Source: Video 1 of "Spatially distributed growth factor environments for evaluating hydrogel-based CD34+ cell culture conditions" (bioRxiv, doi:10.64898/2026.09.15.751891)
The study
The authors encapsulate human umbilical cord blood-derived CD34+ cells (blood stem and progenitor cells) in a thin fibrin hydrogel inside a microfluidic chip. The square culture compartment (7.64 × 7.64 mm, 50 µm high) is held in by trapezoidal pillars, with a media channel along each of its four edges. They compare growth factor gradients with uniform control media.

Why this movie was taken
It is a close view of one imaging tile (region of interest 60) from donor 4 in the StemSpan control condition, where the same complete expansion medium is in all channels. Cells were seeded at 10 million per mL in 1 mg/mL bovine fibrin. Label-free brightfield, 20× objective, single focal plane, so cells can lie out of focus. Single panel; field of view 670 × 670 µm; images about every 8 min according to the legend. Imaging generally began about 2 h after seeding and cultures ran up to 5 days, but no clock is printed and 387 frames at 8 min would cover only about 52 h, so exact timing is unsure. Jumps occur where medium was exchanged and positions were reset.

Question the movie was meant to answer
How do the cells look and behave in the hydrogel over the culture, in number, shape, size and position?

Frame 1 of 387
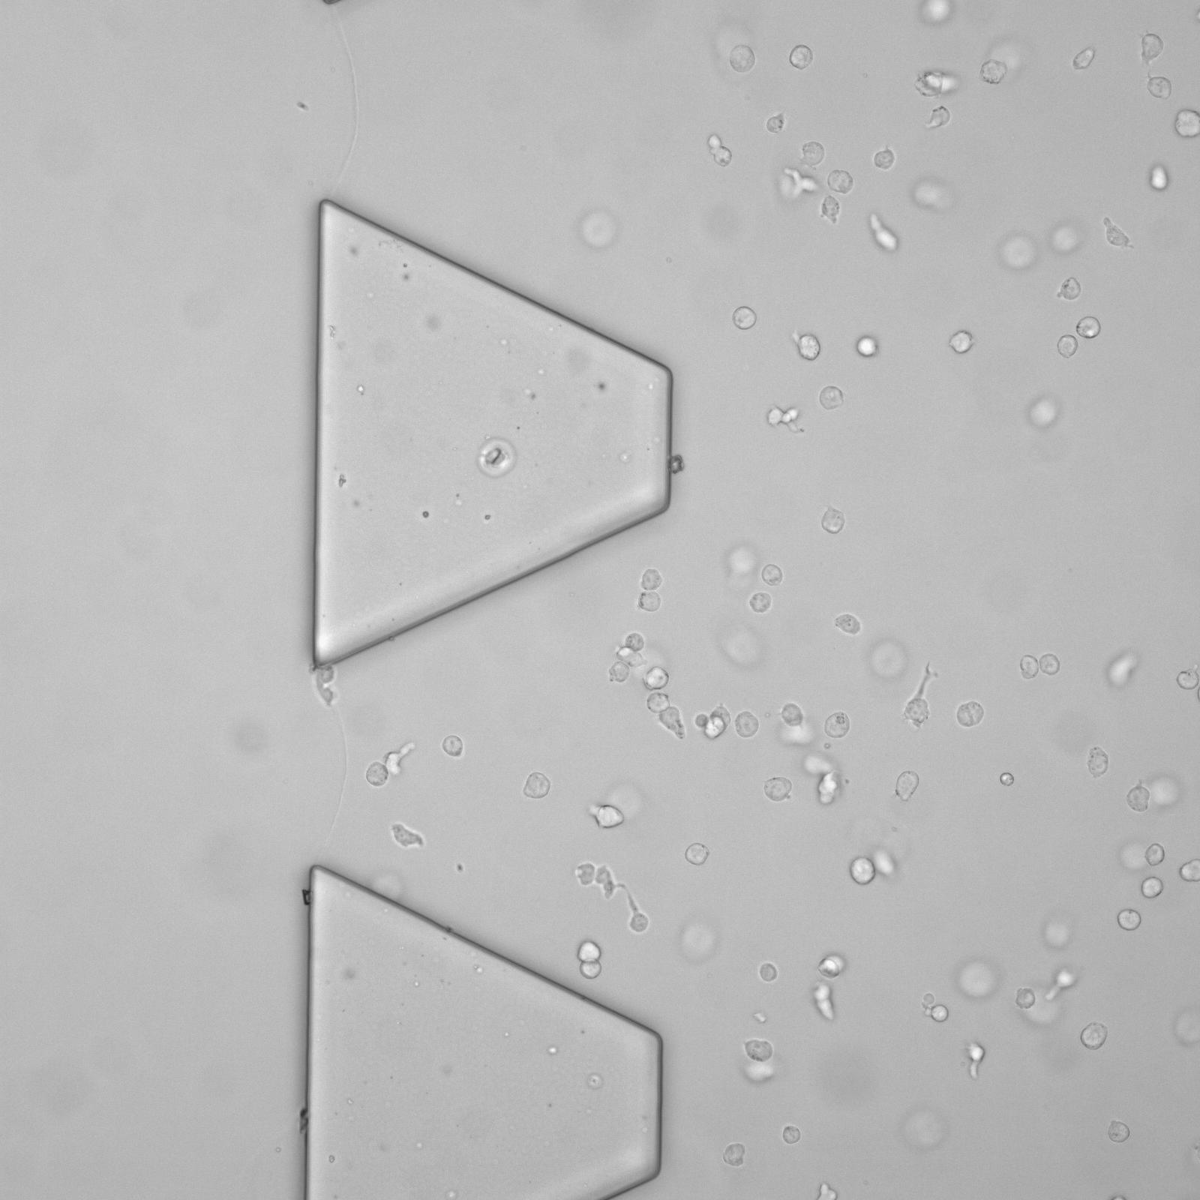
Cord blood CD34+ cells, a mix of blood stem and progenitor cells, sit here in a soft, porous fibrin mesh pinned between trapezoidal pillars. Complete medium diffuses in from the side channels, and its cytokines should keep the cells alive, cycling and gradually differentiating. Because every channel carries the same medium, no growth factor gradient is imposed, so the movie shows baseline division, migration and death.

The gel ends at the faint curved line between pillars. Cells lie on its inner side and the channel is essentially empty, so the gel is holding them. They are sparse and mostly single, and blurred cells among sharp ones show that they are suspended at several depths.

Many cells are round and roughly 10–15 µm across, but a substantial minority are already polarised: some are pear-shaped, and others draw out a thin tail tens of micrometres long. In other studies, motile haematopoietic progenitors form a leading edge and a trailing uropod, so these cells are probably crawling through the fibrin, though one frame cannot show movement. Touching pairs may be recent daughters or chance neighbours. A few small, bright, compact bodies could be dying cells or simply cells off the focal plane.

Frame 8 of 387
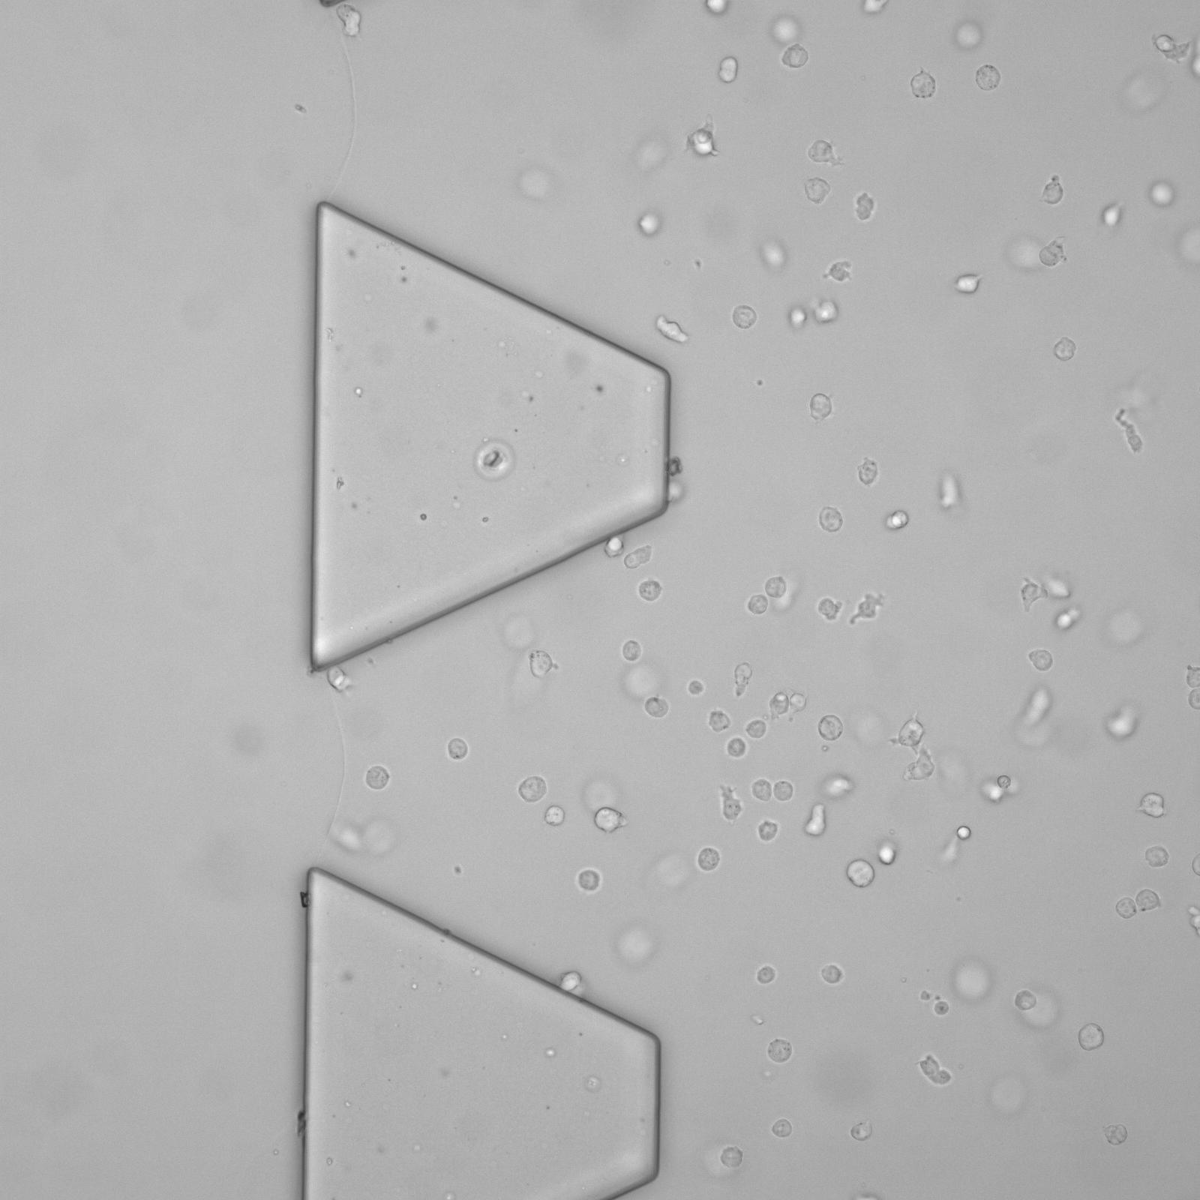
The polarised progenitors are actively crawling: those with tails or irregular outlines have left their starting places, and many shift by more than a cell diameter between consecutive frames. This supports the earlier guess of migration. Several round cells, including those just inside the gel edge, barely move, so the gel is not simply drifting. Fast shape change suggests amoeboid movement, probably powered by actin protrusion in front and myosin contraction behind. One cell turns from pear-shaped to round and re-extends a small protrusion while staying put, so polarity can switch without travel.

At least two cells divide just beyond the pillar tips, level with the gap. One round cell becomes a touching pair between frames 3 and 4, another between 6 and 7, with daughters roughly four-fifths of the parent's diameter. In another study, fresh cord blood CD34+ cells took 35 h or more to divide first (PMC5531424), so these were probably already cycling when embedded. The companion StemSpan video of this donor carries a clock stepping 16 to 19 min, so I count about 16 min per frame here, not the legend's 8.

Deeper in the gel, a row of tiny dark bodies stays put from frame 2, probably the remains of a cell that died around seeding. No cell is seen in the channel, and no shared direction is evident.

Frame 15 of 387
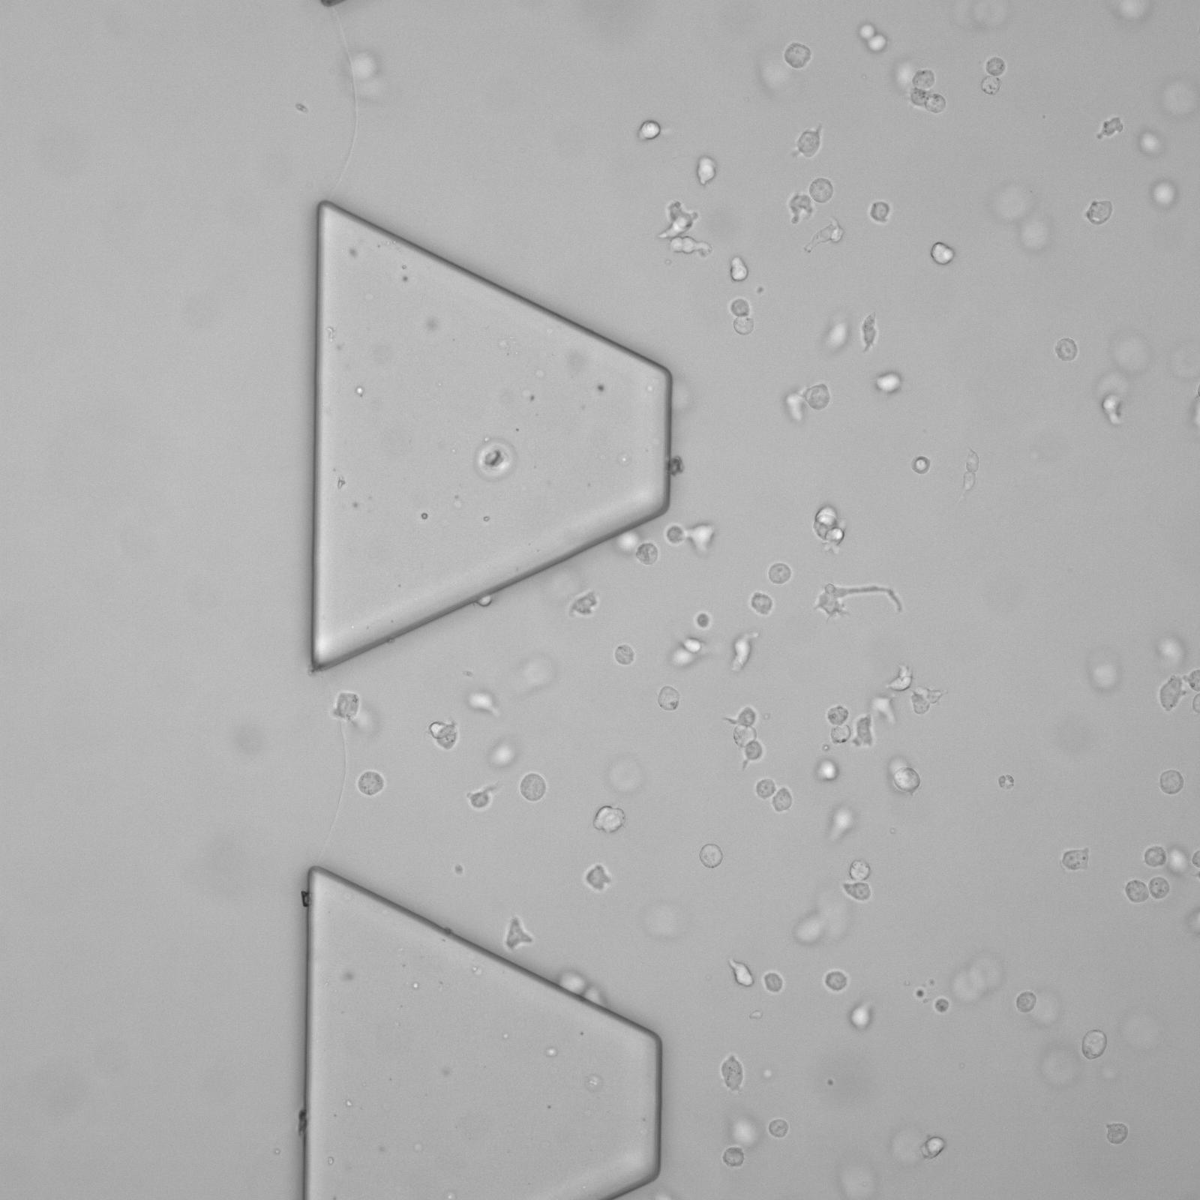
The progenitor population keeps splitting its behaviour between crawling and staying put, and at least two more cells divide. Deeper in the gel above the upper pillar's tip, a large round cell becomes a touching pair between frames 13 and 14, within one interval. Beyond the gap between the pillars, another smooth, round cell about 15 µm across gives way by frame 11 to a stable pair, each roughly three-quarters of its diameter. A neighbour crowds that site at frames 9 and 10, so the split itself is partly hidden. These daughters stay together, and one is starting to elongate.

Crawling cells take on stellate, spindle and tailed shapes that rarely last from one frame to the next, as expected if actin protrusions and contraction are constantly remodelled. Beyond the pillar tip, two irregular cells appear to touch; one frame later a single body carries a thin, kinked process about 40 µm long. This is probably a stretched uropod or tether, though a thin second cell is possible.

Several round cells, including a large ruffled one between the pillars, hardly move, so ruffling need not produce travel. One cell reaches the gel edge, but none is seen in the channel.

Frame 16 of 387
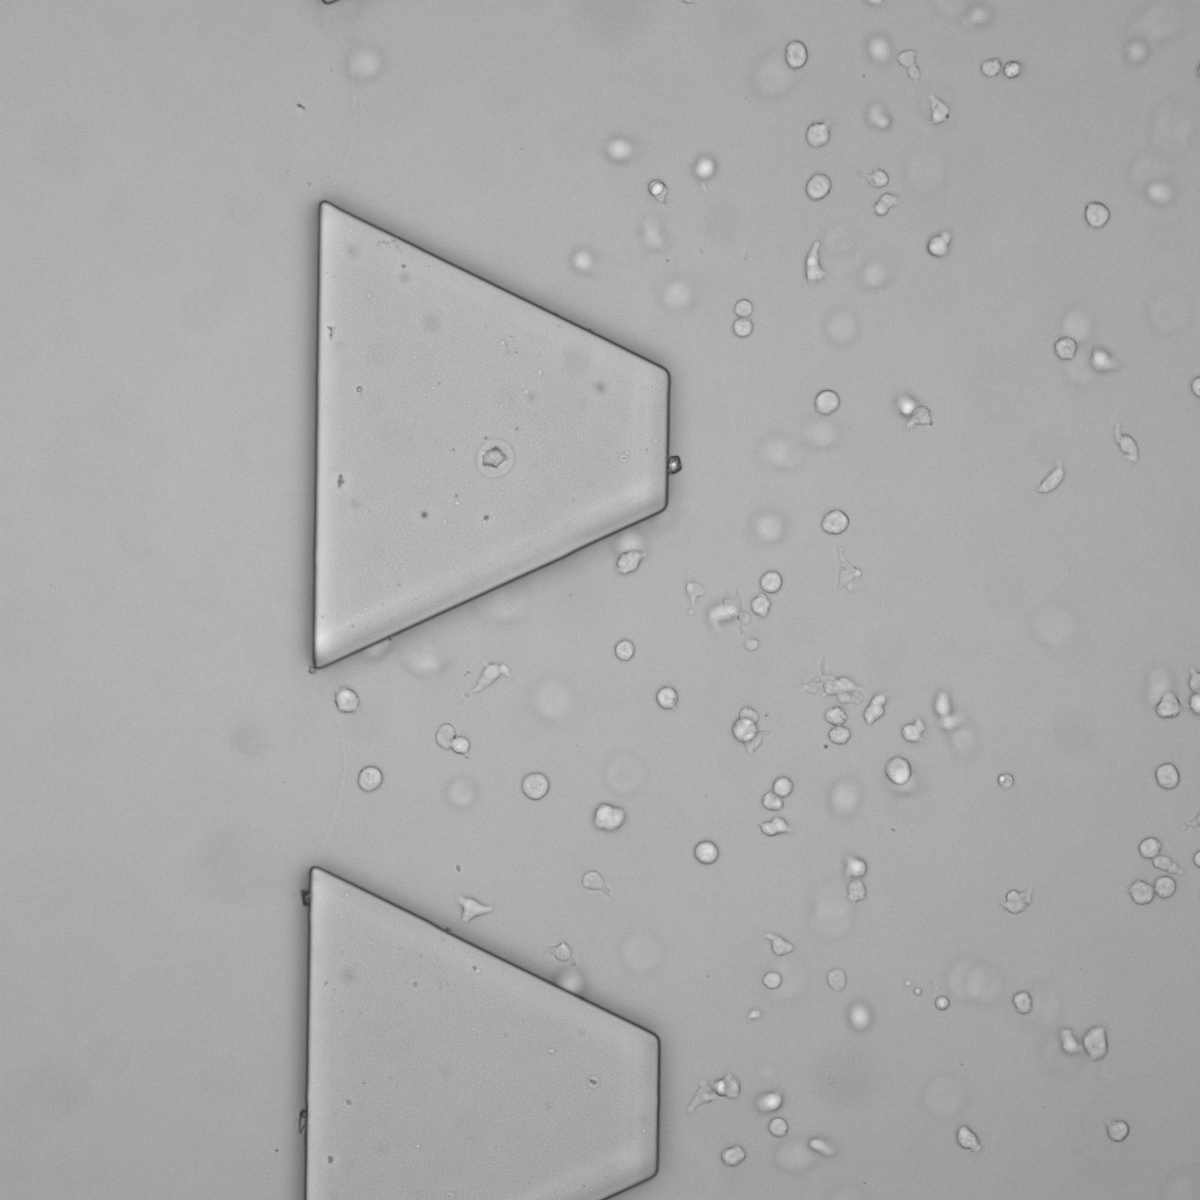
The progenitors still split into crawlers and sitters, and this interval separates the two groups well. Many round cells hold their places, including the large ruffled cell between the pillars and several touching pairs, while most irregular or tailed cells cannot be matched to their former positions. The gel is therefore still anchoring resting cells while motile ones squeeze past.

Crawling also loosens contacts. Two round cells deeper in the gel, each overlapped by an irregular neighbour before, now sit alone, so those contacts were probably passing encounters. A three-cell cluster has also broken up. The 40 µm process is gone, consistent with a retracting tail, although the cell may have left the focal plane.

The focus shifted here, so smoother, brighter cells and apparent gains or losses need not reflect biology. The squarish cell at the gel edge has rounded up in place, and I see no clear division or escape into the channel.

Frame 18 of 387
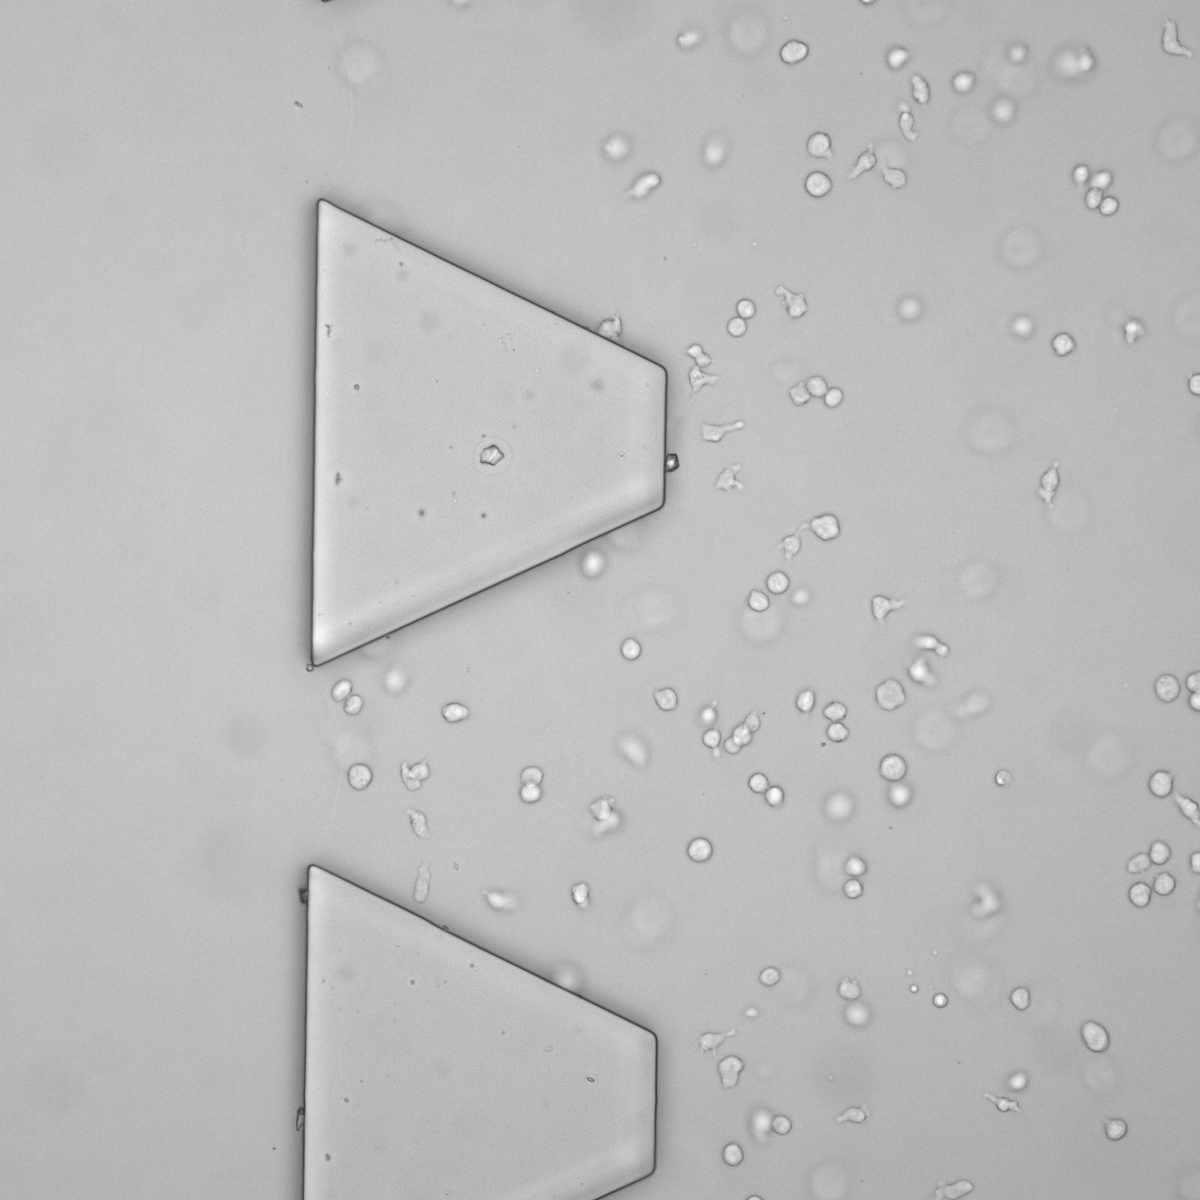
Several progenitors divide almost together, so the culture is proliferating as well as crawling. Between the pillars, a smooth round cell about 15 µm across becomes two touching round daughters of roughly 12–13 µm by the next frame. One frame later, a stationary round cell at the gel edge also becomes a touching pair. Since each split fits within one frame interval, about 16 min, anaphase and cytokinesis are probably quick. Beyond the pillar tip, another large round cell probably divides, though an adjoining neighbour makes a trio. A fourth division is possible where a round cell gives way to a four-cell cluster.

Some of the "sitters" were therefore probably cells rounded for mitosis, not simply resting as I suggested. The large ruffled cell is now lobed, perhaps dividing or overlapped by another cell.

Several irregular crawlers now lie beside the pillar tip, but their routes are unresolved and a few arrivals do not show directed migration. None is seen in the channel.

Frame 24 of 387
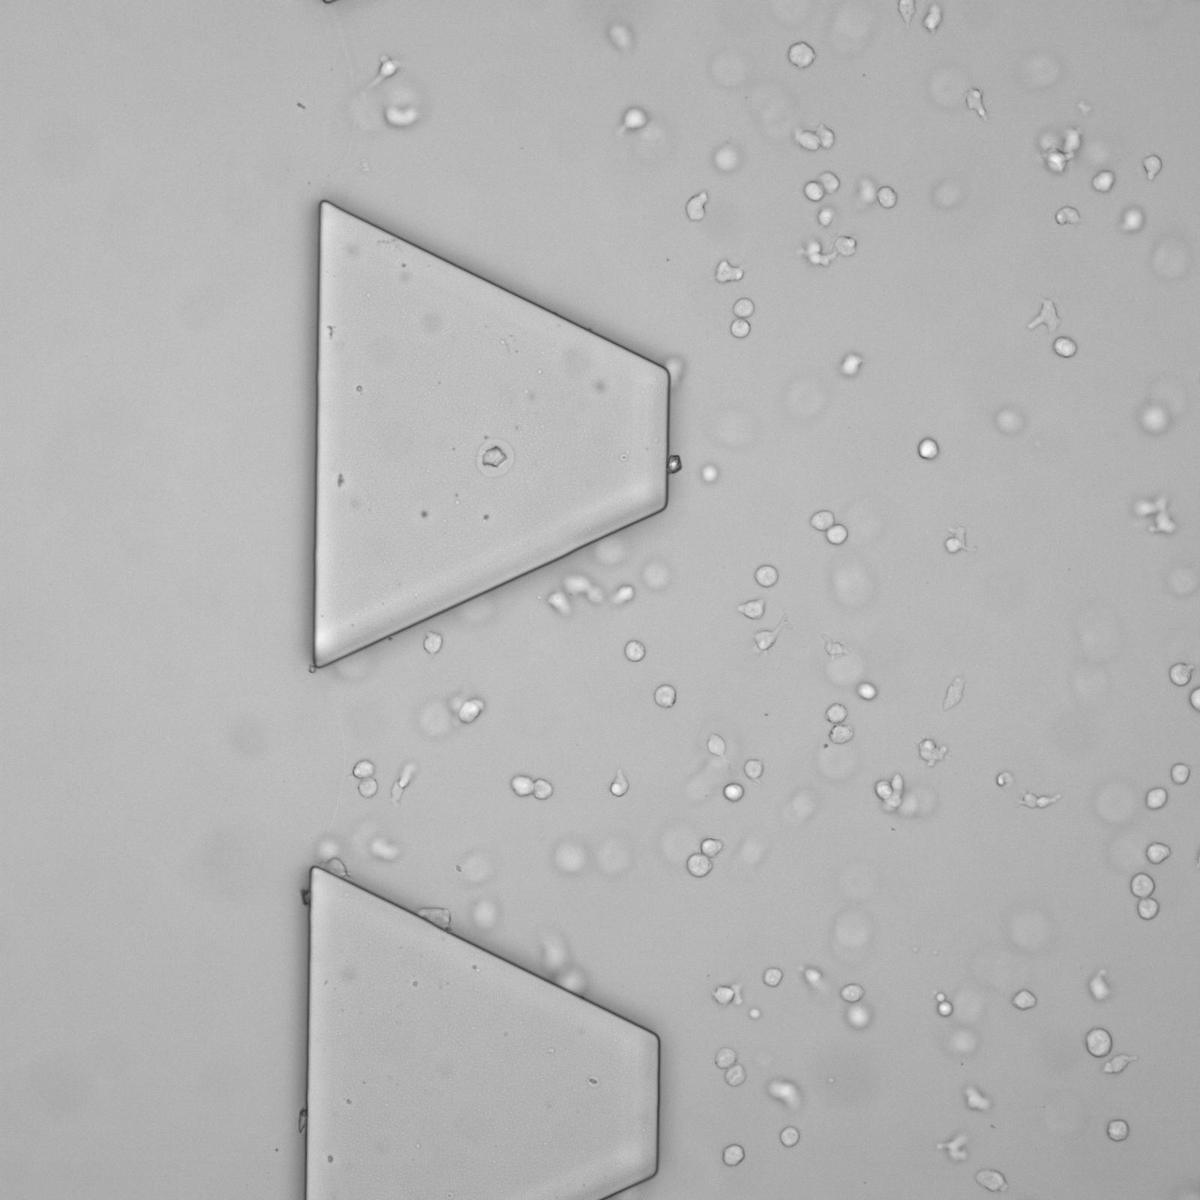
The progenitors divide in a burst, and their daughters differ in how soon they move. At the gel edge between the pillars, a round cell about 14 µm across that has held its place becomes two smaller touching cells between frames 20 and 21; these briefly separate but stay close. Straight past the upper pillar's tip, a large round cell splits between frames 22 and 23. Deeper in the gel above that tip, two round cells that sat side by side divide within a frame of each other, by frames 23 and 24, as sisters in step might. Off the lower pillar's tip, a large ruffled cell smooths and becomes a pair by frame 24, so ruffling does not exclude division.

The pair that formed earlier by the pillar corner elongates and leaves its place within a few frames, so some daughters probably rebuild a polarised actin cortex soon after cytokinesis. Another pair stays joined for all six frames, about 1.6 h, merely pivoting about a quarter turn. Adhesion, a persisting midbody bridge or slow repolarisation could explain this.

The crawlers gathered at the pillar tip have dispersed, so that crowd gives no sign of directed migration. A few small compact bodies deeper in the gel stay put, which fits dying cells or fragments. None is seen in the channel.

